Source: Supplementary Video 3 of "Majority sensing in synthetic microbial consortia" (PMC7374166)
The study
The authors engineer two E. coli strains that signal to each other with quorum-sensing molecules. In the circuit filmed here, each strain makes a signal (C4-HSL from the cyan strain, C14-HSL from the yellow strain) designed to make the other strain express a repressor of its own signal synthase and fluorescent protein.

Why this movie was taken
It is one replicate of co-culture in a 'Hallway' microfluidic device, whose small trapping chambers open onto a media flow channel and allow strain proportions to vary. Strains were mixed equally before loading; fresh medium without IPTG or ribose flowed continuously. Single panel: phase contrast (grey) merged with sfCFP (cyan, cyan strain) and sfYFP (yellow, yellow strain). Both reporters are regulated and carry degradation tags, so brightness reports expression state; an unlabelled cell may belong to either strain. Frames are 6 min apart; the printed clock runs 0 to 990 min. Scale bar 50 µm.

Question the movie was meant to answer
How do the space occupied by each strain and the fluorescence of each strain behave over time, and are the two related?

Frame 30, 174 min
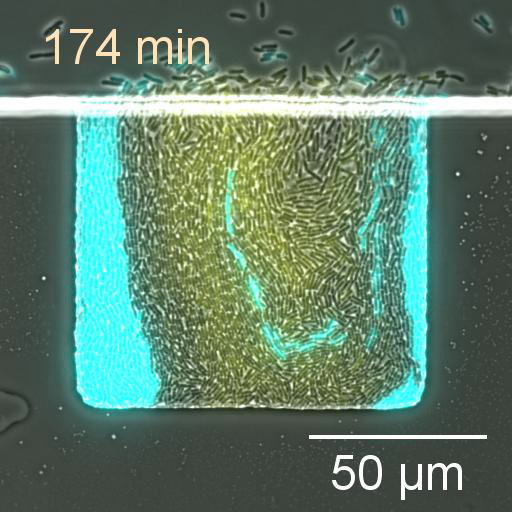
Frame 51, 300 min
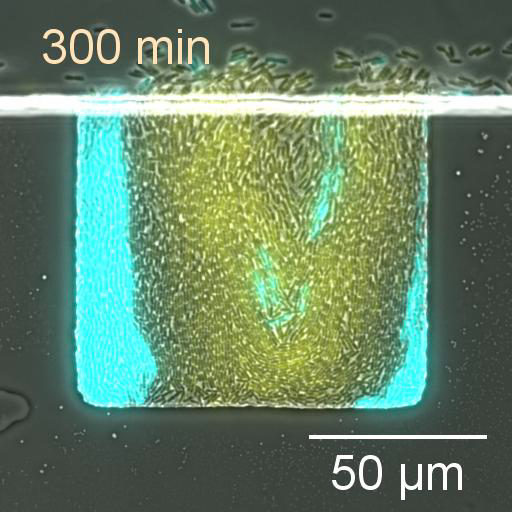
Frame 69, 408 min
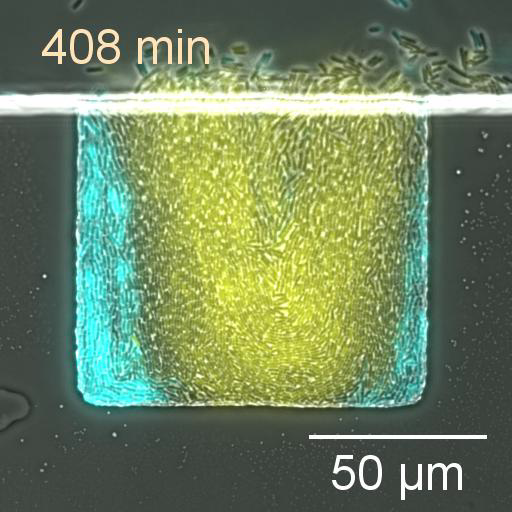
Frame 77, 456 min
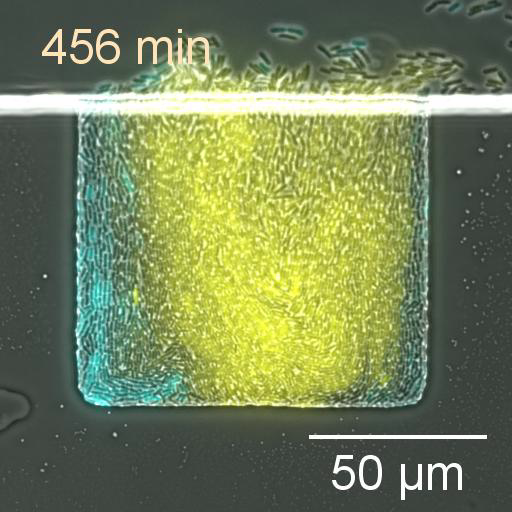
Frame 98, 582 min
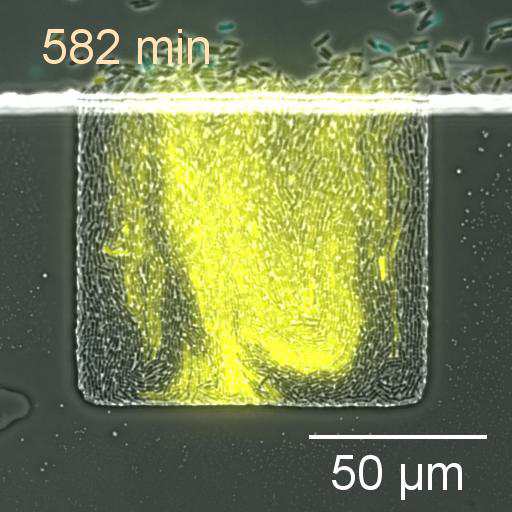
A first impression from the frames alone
Cyan shutdown comes close together in surroundings with very different neighbours. Seen: fragments surrounded by sfYFP-expressing cells keep clear sfCFP for hours, then lose most of it between about 306 and 396 min. The thick wall band starts fading visibly only tens of minutes later, although many of its cells border few yellow cells. Inference: a trap-wide C14-HSL threshold would explain the long tolerance and near coincidence, whereas the yellow strain's response to cyan cells looks local. C14-HSL is more hydrophobic than C4-HSL, so a longer effective range would be unexpected. Unequal sensitivities or delays could also explain it.

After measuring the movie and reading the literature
Cyan cells dim first amid yellow neighbours
In one bacterial trap, separate groups of cyan cells along the walls began dimming within about 50 minutes of each other, whereas small cyan groups surrounded by yellow cells faded an hour or more sooner, and no second trap clearly showed the same pattern.

This is one trap, the pattern was not clearly repeated in any of the three other majority-wins movies, and the signal itself was never measured. Within those limits, part of the reader's observation stands.

The cyan fragment tracked through the yellow mass stays bright for hours, drifts down from 216 min, and drops steeply after about 306 min to the level of a cyan-free window. Single cells can be seen dimming. Its half time, 324-330 min, is robust; its start is not, ranging from 246 to 306 min with the choice of baseline.

The wall band cannot be timed directly, because its pixels are clipped. The glow it throws across the wall is not. After allowing for changing cyan area, glow falls below 90% at about 300-350 min in 5 of 5 wall patches, covering 3 cyan groups from a thick band to a thin sliver. Clipped pixels would date the start to 360-402 min. So saturation inflates the band's delay, though a true onset lag of up to about 100 min remains possible. The finish certainly differs: all five patches reach half 55-110 min after the fragment. One weak signal, below the left corner, goes against this order, halving at 342-366 min.

The reading I favour is a shared but graded C14-HSL signal, strongest in the yellow centre and rising as yellow expression rises (threefold from 180 to 396 min). That wall groups of different thickness start together argues against purely neighbour-driven inhibition; that the fragment finishes first argues against a perfectly uniform threshold. Lactonase was induced in the device, which should make gradients more likely. All of this is inference.

The proposed contrast, long-range C14-HSL and local C4-HSL, is untested. Yellow shows a gradient of about 20-25 um, but the matching cyan gradient is hidden by clipping.

The replicates limit the claim. In Video 1, two patches of one band fall together, but no surrounded fragment was tracked. In Video 5, a filament disappears about 200 min before its band falls, with outflow contributing. In Video 4, dim cyan clusters survive among yellow cells for hours.

The paper plots only strain averages, and for this trap its average cyan turns down near 300 min. Its model has no diffusion. The nearest study opened found that distance changes response strength but not response time. What is left as new is modest: the order of shutdown inside one trap. Raw unclipped channels would decide it.

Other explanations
(1) Uniform trap-wide threshold with one onset; about 12%. For: common wall onset. Against: tip half-fall earlier than 5 of 5 wall patches; Video 5.
(2) Short-range, neighbour-dominated inhibition; about 18%. For: fragments first; Video 5 filament early; tip onset may lead by up to about 100 min. Against: thick band and thin sliver start together after area correction; Video 4 clusters among yellow stay dim-cyan for hours.
(3) Geometry and outflow making thin fragments look faster; about 15%. For: fragments are pushed to the opening; the tip was already sliding from 216 min. Against: fragments were equally thin and bright earlier. Area loss was tested for walls and explains little on the left (predicted 0.96, observed 0.79 at 336 min, left low), but it was not tested for the tip.
(4) Global lamp, focus or medium change; about 5%. Against: yellow rises as cyan falls, background constant.
The claimed contrast of local C4-HSL and long-range C14-HSL is untested: yellow's gradient over about 20-25 um cannot be compared with clipped cyan.

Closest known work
Nearest: PMC7228966 (opened). Same: E. coli strains in microfluidic chambers, AHL signalling, response strength falling with distance while response time does not change; also a C4-HSL/3-OHC14-HSL oscillator weakened by distance. Differs: fixed separate chambers, activation or lactonase circuit, no co-repression, no touching domains. PMC7374166 (opened): same movie; strain averages only. PMC7290156 (opened): within-strain toggle in an imposed gradient, sharp domains with hysteresis. PMC8489724 and PMC9563066 seen only as search results. Alnahhas 2019 is cited in a check but was not opened. Left as new: the order of shutdown among cyan groups in one co-repressive trap.

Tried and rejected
My earlier claim that fragment and wall onsets agree within 30 min: withdrawn, because the tip's 90% time moves from 246 to 306 min with baseline. My earlier exception for the right sliver: removed by area correction. Direct band intensity: clipped. Blue minus red glow: yellow glow contaminates it. Some 90% times of 216 min in a check arise because glow was still rising then, not from a fall. Fixed control window before about 260 min held the fragment. Upper left rows: edge movement. Area correction in the replicates fails once cyan dims below the mask threshold, so late ratios in a check are meaningless. Automatic scale bar failed. Searches in checks found nothing closer.

